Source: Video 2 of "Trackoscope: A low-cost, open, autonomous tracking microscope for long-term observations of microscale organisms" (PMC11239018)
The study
The authors build an inexpensive two-axis motorised microscope that follows moving microorganisms using image-based tracking, and test its optics, speed and use on organisms of different size and behaviour.

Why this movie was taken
It is part of the evaluation of imaging quality. After a title card, clips are listed in the caption in this order: the ciliate Blepharisma (10x objective), the ciliate Stentor (10x), two Tardigrada (10x), and the ciliate Spirostomum ambiguum (4x, dark field). The label on the last clip says it was captured with a Raspberry Pi HQ camera. No genetic marker or fluorescent label is described; contrast comes from light. Bright field uses an LED ring light with a white backing behind the sample; in dark field, light is directed around the sample from below, so organisms look bright on black. The dark-field clip has a 1000 µm scale bar; do not assume it applies to other clips. Frame interval and playback speed are not stated.

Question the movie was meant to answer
How much of each organism's structure and movement can be made out with this microscope at each magnification and illumination?

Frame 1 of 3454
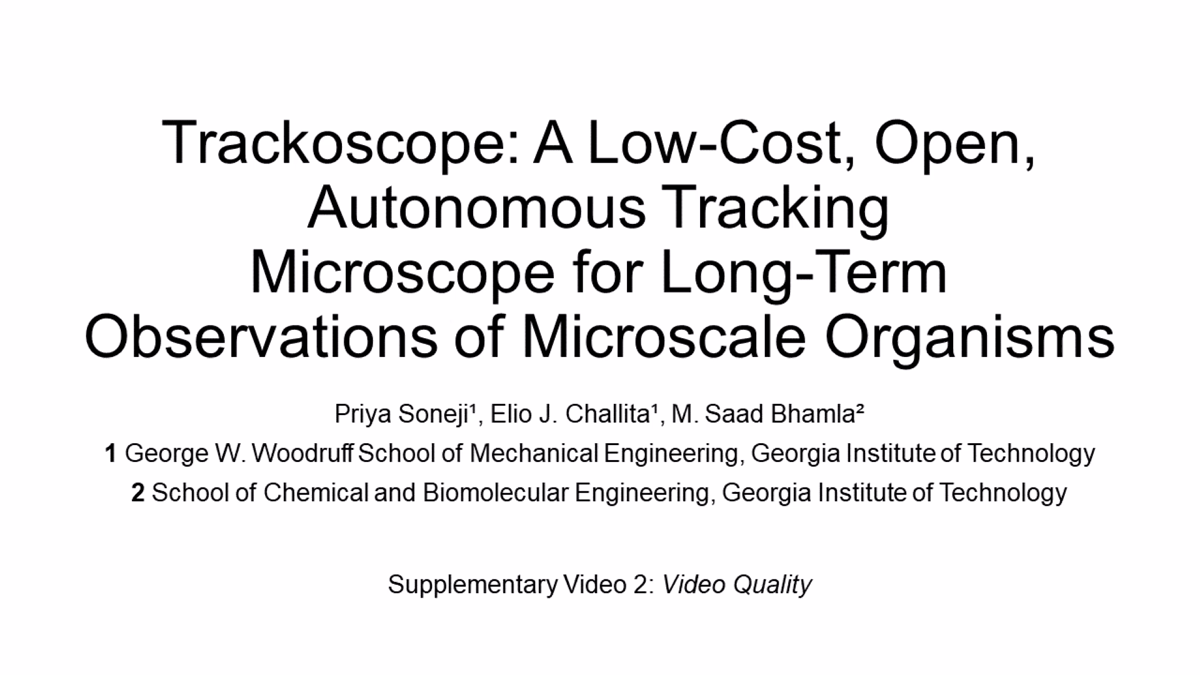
The system is a set of free-moving microscopic organisms, three single-celled ciliates and a small animal, each of which moves and feeds in its own way. From other work, Blepharisma, Stentor and Spirostomum are heterotrich ciliates: rows of cilia drive swimming, while a band of fused cilia, the membranelles, sweeps food toward the mouth. Contractile vacuoles expel the water that enters by osmosis. Stentor and Spirostomum can also shorten within milliseconds, when calcium triggers contractile fibres called myonemes beneath the cell surface; Blepharisma is much less contractile. Tardigrades are multicellular: muscles pull on a flexible cuticle against pressurised body fluid, moving four pairs of clawed legs, and a muscular pharynx sucks in food.

The clips will test how much of this can be read without labels. Bright field relies on pigment, density and refraction to show the cell or body interior, whereas dark field relies on scattered light and should favour outline, posture and swimming path. Individual cilia may be too fine or too fast to resolve, so their action may have to be inferred from body movement or carried particles.

No organism is visible yet: this frame is only the title card, so it says nothing about physiological state or behaviour.

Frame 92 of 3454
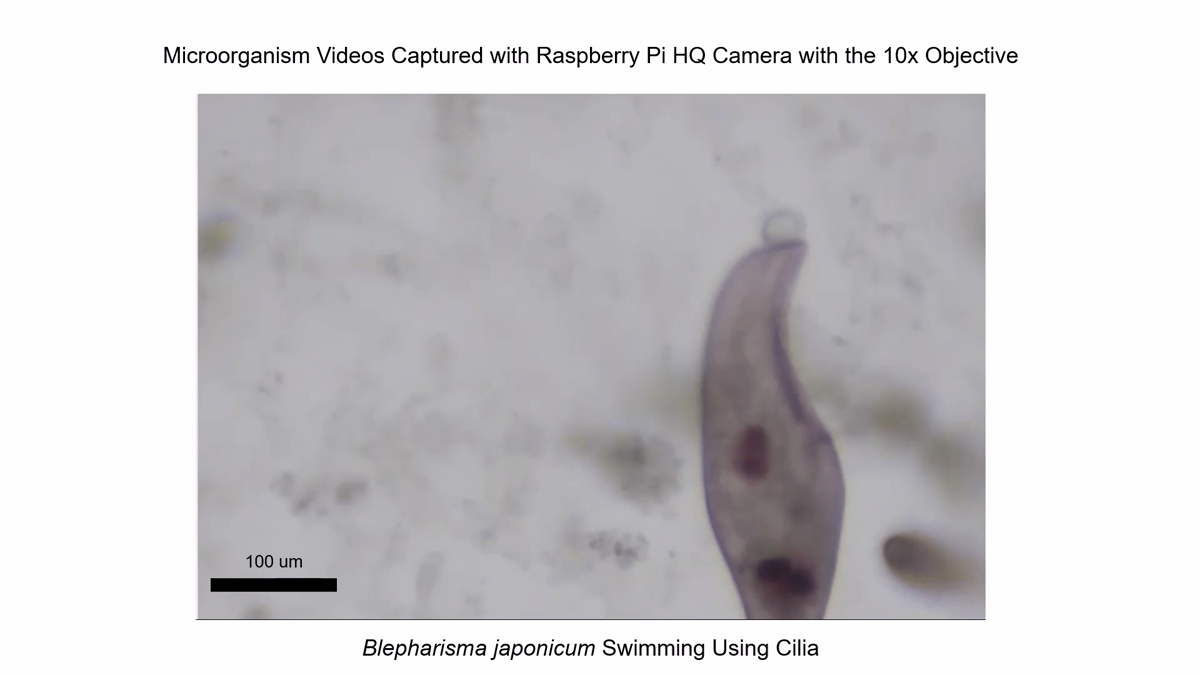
The first organism is *Blepharisma japonicum*, a single large cell built around a feeding groove. More than 300 µm of it is visible, with the rear cut off. Its narrow, hooked front widens behind a concave margin, where a darker band probably marks the peristome. In this genus, membranelles line that groove and, with an undulating membrane opposite, drive bacteria and small protists to the mouth at its rear end, here probably near the shoulder where the body broadens.

The cell's pink-violet tint fits blepharismin, a light-sensitive pigment known to sit in granules beneath the membrane and to serve in light avoidance and defence. The dense, reddish-dark bodies deeper inside are probably food vacuoles digesting pigmented prey; an unstained macronucleus would normally look pale.

The caption says cilia drive swimming, but individual cilia are not resolved, and one view of this cell cannot show its direction or speed. The clear, round-faced body touching the front tip is unidentified, and one view does not show whether it is a sphere or a disc.

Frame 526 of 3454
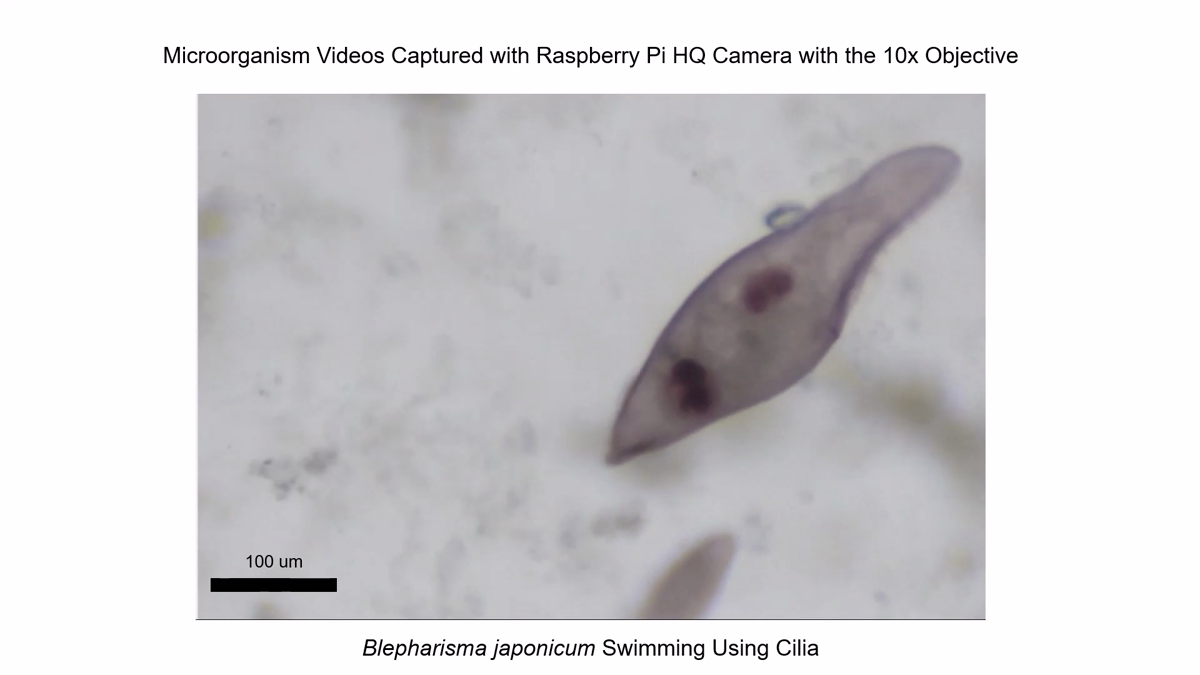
The large *Blepharisma* repeats a cycle of swimming forward, backing up and turning, which looks like a series of avoiding reactions. It makes four forward runs of roughly 150–350 µm. Between them it backs tail-first three times, for about 200–330 µm each, and a fourth reversal has begun at the end. Most turning comes during backing: each complete reversal swings the front about 50–70° away from the mouth side, adding up to about 300°. Debris stays in place, so the cell itself is moving. In the ciliate *Paramecium*, calcium entry reverses the ciliary beat and its decline restores forward swimming [PMC4052044]; the trigger here is unknown. The peristome keeps the same handedness, so no net roll about the long axis is evident.

The whole cell, about 370 µm long, dwarfs its similarly tinted neighbours (up to about 235 µm). Its dark bodies keep their order and approximate positions, so no internal transport is evident. *Blepharisma* is known to form cannibal giants, so these may be vacuoles holding smaller, pigmented kin, though no capture is seen. A pale pocket at the rear is probably the contractile vacuole.

The clear body tips from face-on to edge-on as the mouth shoulder slides against it, so it is a flattened disc; touch or ciliary flow probably tipped it. It stays behind, unattached.

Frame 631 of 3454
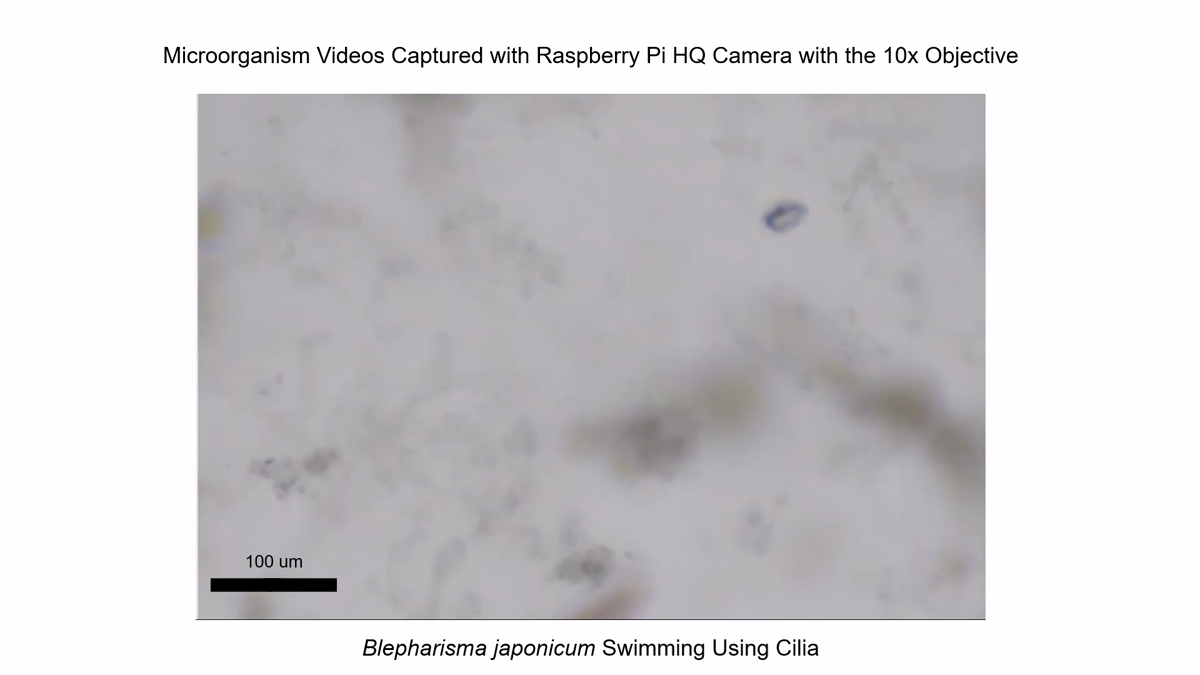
The giant *Blepharisma* carries its fourth avoiding reaction through: it backs up, turns, then swims forward out of view. It travels tail-first for roughly 120 µm while its front starts to swing away from the mouth side. A small debris clump behind the tail starts moving before the tail reaches it, so water pushed ahead of the cell probably carries it; it is displaced by about 50 µm, then drifts partly back, whereas other debris stays put. The cell then swings further, about 50–55° in all, and advances up to about one and a half times as far per frame as it did in reverse.

Repeating the same back-and-turn makes this a recurring response rather than one chance collision. In other ciliates, calcium entry reverses the ciliary beat and its removal restores forward swimming; the trigger here is unknown, and the clear disc is barely disturbed as the front slides past.

A thin, pale fringe along the groove near the mouth is probably membranelles or the undulating membrane. The dark bodies keep their places, so the turn does not visibly stir them.

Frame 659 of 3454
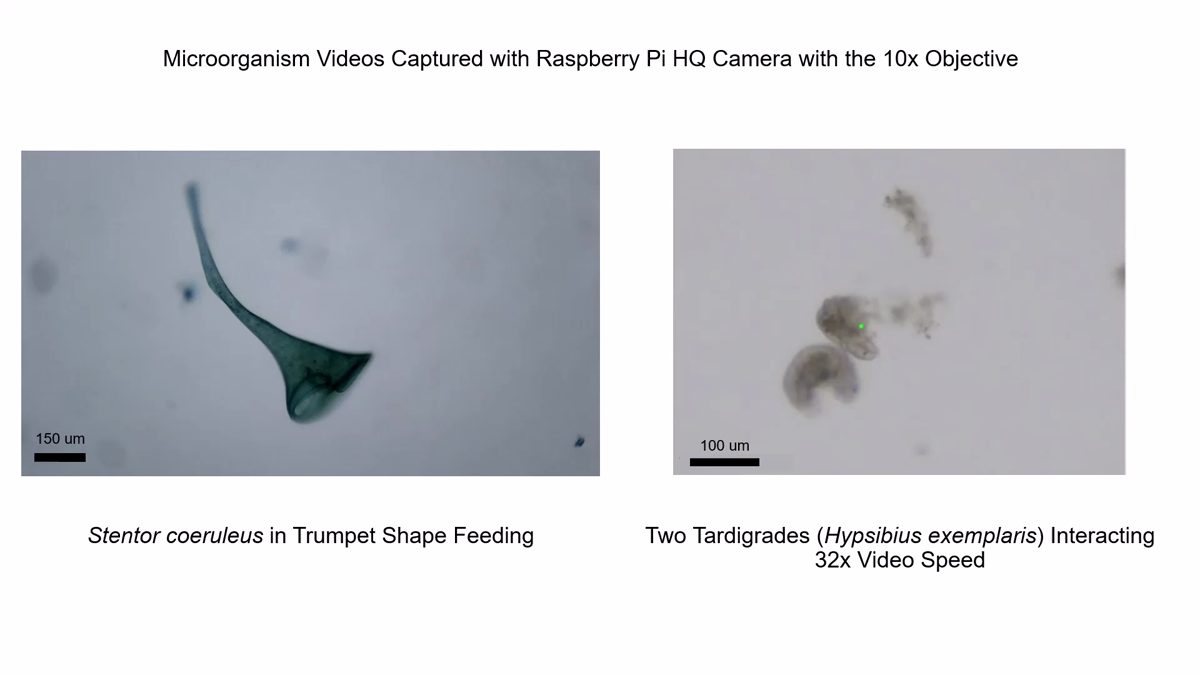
The movie moves to two new systems. *Stentor coeruleus* holds itself as an extended trumpet, roughly 800 µm along its curve, with a flared oral end about 300 µm across. This means its myonemes are relaxed; in this species, cortical microtubule ribbons are known to re-extend the cell after contraction. The rim carries the membranelles, whose current draws prey toward an oral pouch and gullet [PMC8511388]; the dark fold within is probably that path. The caption says it is feeding, but no beating or prey capture is visible. Its colour fits stentorin, a light-sensing pigment in cortical granules. The pale oval near the rim may be the contractile vacuole or the thin oral field.

Two *Hypsibius exemplaris* touch, the lower one curled, probably belly inward, around a dark midgut. Mating is unlikely, since laboratory strains are parthenogenetic, so contact may be chance. The bright dot is probably a tracking mark.

Both clips open on what looks like a held image, so the lack of movement here says nothing about whether either organism is at rest.

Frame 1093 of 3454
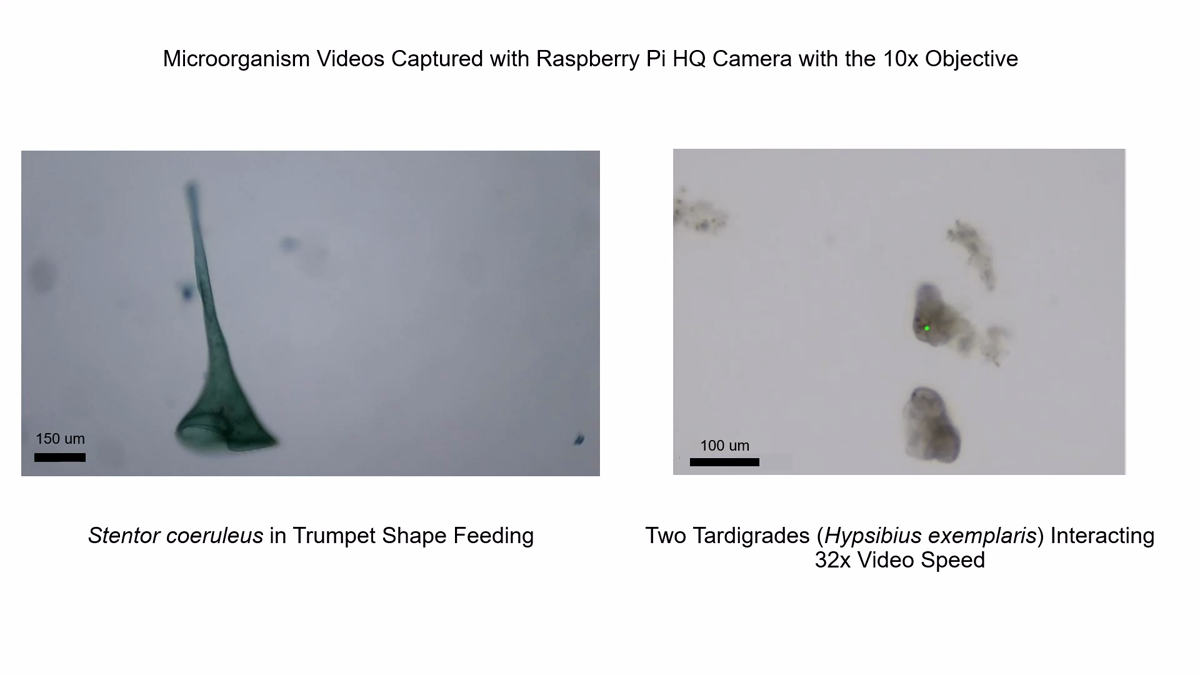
The *Stentor* pivots on its posterior end without contracting. The stalk tip stays fixed, consistent with an attached holdfast, while the oral end swings about 25° around it and the bent body straightens, turning the bell's own axis by about 45°. The swing comes in one smooth episode, then the pose holds nearly still. Length along the cell stays near 800 µm and the bell stays flared, so this is not the calcium-triggered whole-cell contraction. Uneven ciliary thrust or graded one-sided myoneme shortening could reorient the feeding funnel; nearby particles staying put gives no sign of a strong current. The pale oval turns with the rim, as either an oral field or a cortex-anchored contractile vacuole would.

The tardigrades part, meet again and part once more. The lower one uncurls into a walking posture with leg pairs showing, presses its front against the debris-holding animal, passes along its underside, then moves below it and curls. The two end about 160 µm apart. Trunk muscles working against body fluid fit this stretching and curling. The upper animal meanwhile bends repeatedly beside its debris but barely travels. The second meeting is brief and shows no mating posture, so chance contact during walking is enough to explain it.

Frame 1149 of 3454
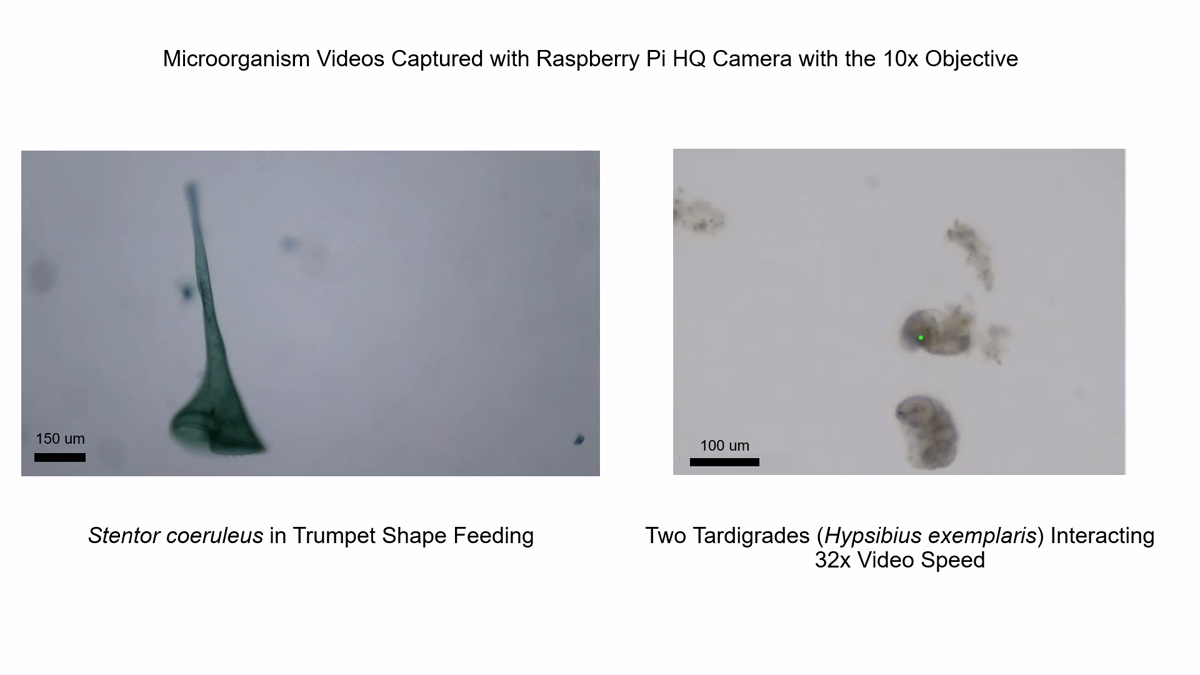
The *Stentor* makes only a small sway, keeping its feeding trumpet extended. With its stalk tip fixed, the oral end drifts slightly one way, then back past its starting direction by roughly 4° between extremes. The rim looks slightly narrower as its pale face changes aspect, so the bell probably tilts or rolls rather than closing. Small imbalances in membranelle thrust or graded myoneme tension could do this; the unchanged length argues against whole-cell contraction. Nearby particles still reveal no feeding current.

The upper tardigrade curls, re-extends, then curls again and turns broadside beside a debris clump, while the lower one bends more deeply. Longitudinal muscles shortening on one side probably bend each trunk, and body-fluid pressure helps it straighten. Despite this effort at 32x speed, they stay roughly 150 µm apart and barely travel. Their legs may find little grip here, although the lower animal walked shortly before, so curled posture or hold on the debris may matter more; the upper animal's claws may be what keeps it there. No renewed contact occurs, so nothing here suggests a social response.

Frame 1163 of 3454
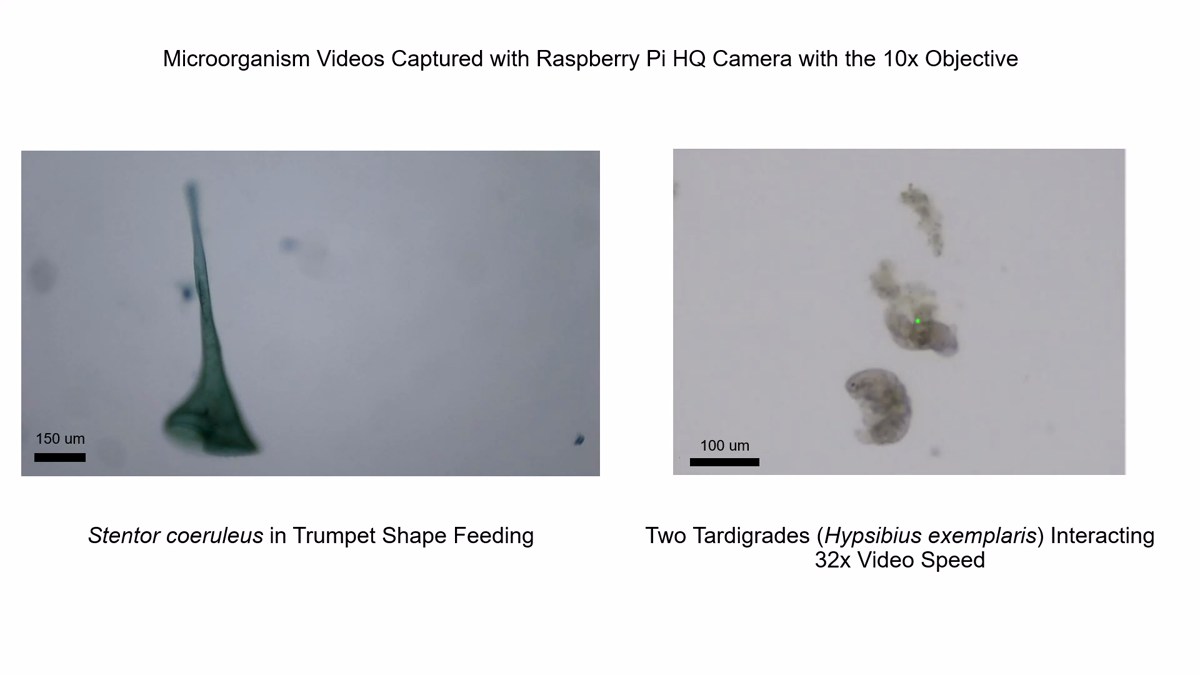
The upper tardigrade repeatedly bends, stretches and shortens, and it appears to haul its debris with it. Its front end first uncurls toward the other animal, then swings away as the trunk lengthens, and finally draws back into the debris. A clump against its body moves roughly 30 µm relative to the free strip of debris nearby. This strengthens the idea that the claws hold the debris, although entanglement would look similar. Leg and trunk muscles probably pull against material that is loose itself, so the effort moves the clump more than the animal.

The lower tardigrade stays strongly curled and in place beside that strip; the larger jump of the whole scene is stage motion. The dark point at its head end is probably an eyespot. The animals come within about 30 µm, but no contact is visible, so the upper one's brief turn toward its neighbour need not be social.

The *Stentor* drifts only slightly at the oral end and stays extended.

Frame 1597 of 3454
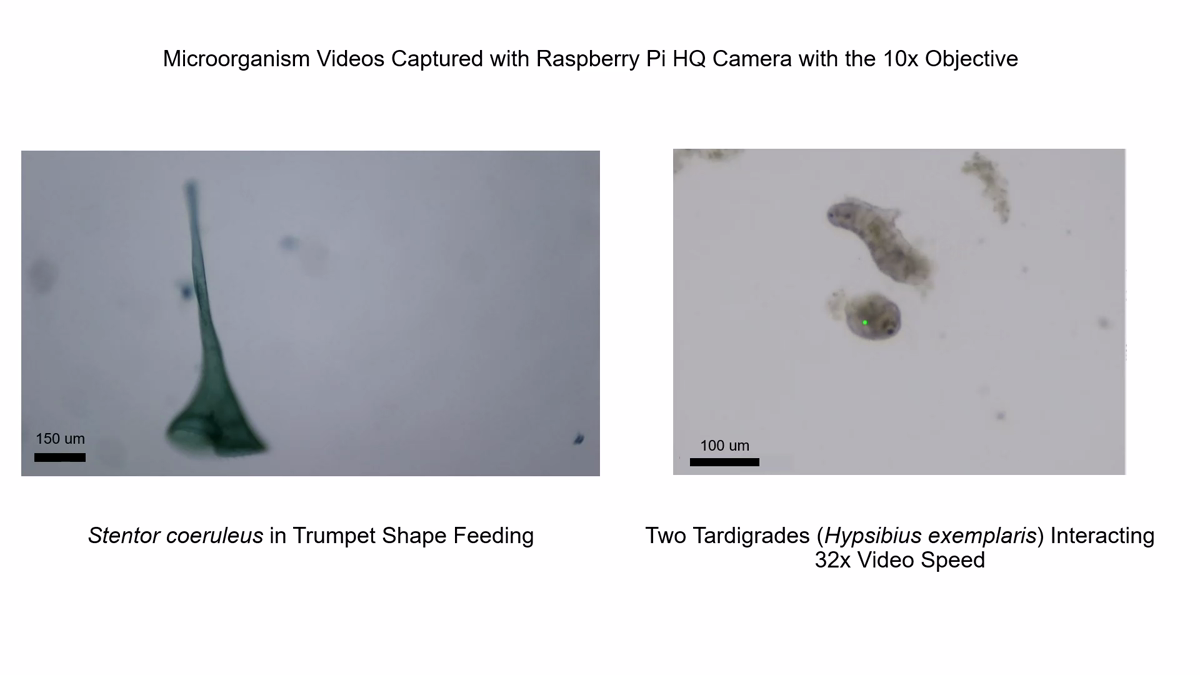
The lower tardigrade crawls past its neighbour, touching it on the way. First the debris-holding animal curls into a ball around its clump, while the lower one stays bent. The lower one then uncurls to about 170 µm, closes the gap, and the two press together with debris between them. They separate with places swapped: the longer animal, about 180 µm when straight, has moved roughly 150 µm relative to the free debris strip and lies beyond the shorter one, which still holds a clump. Body size and the clump both support this identity. Relaxed trunk muscles and body-fluid pressure probably straighten the walker, with legs then pulling against debris or the other body, so these animals can gain enough grip to travel.

Relative to the free debris strip, both finally shift roughly 75–95 µm in the same direction. The extended animal appears to lead, with leg-like projections near its front, so it may be dragging its neighbour through tangled debris. Shared debris explains the meeting without a social response.

The *Stentor* sways only a few degrees and stays extended, showing no whole-cell contraction.

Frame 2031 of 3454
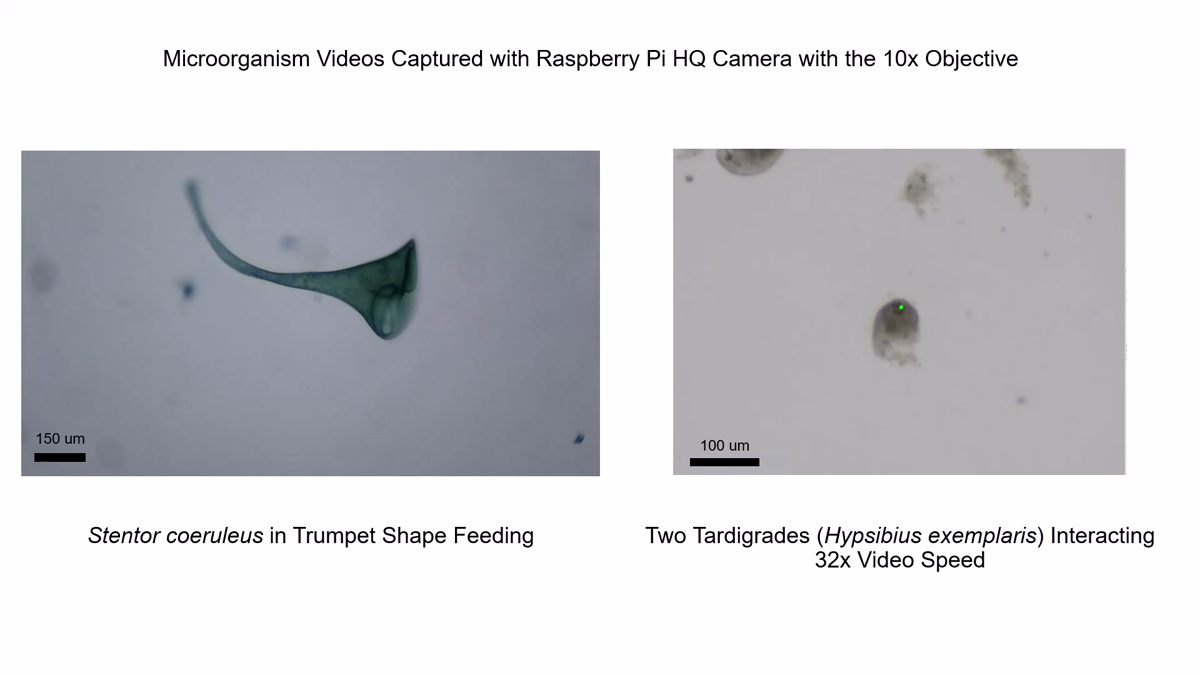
The *Stentor* bends its stalk and re-aims its feeding funnel without contracting. After little movement at first, the bell swings steadily while the stalk tip stays put, then slows. It finishes turned about 80°, while the line from stalk tip to bell turns only about 55°, so much of the turn comes from stalk curvature. Length stays near 800 µm, the rim stays flared and nearby debris is still, arguing against whole-cell contraction or bulk flow. Graded one-sided myoneme shortening or sideways membranelle thrust is likely. The dark loop beside the pale oval is probably the oral pouch. The oval is still present without a visible collapse in the sampled views, which slightly favours the oral field over an emptying contractile vacuole.

The tardigrades part. The upper animal stretches, curls around its clump, then moves at least 200 µm, mostly late, leaving a clump behind, probably its own. Release likely freed its legs to walk; the lower animal keeps its debris, bends repeatedly and travels far less.

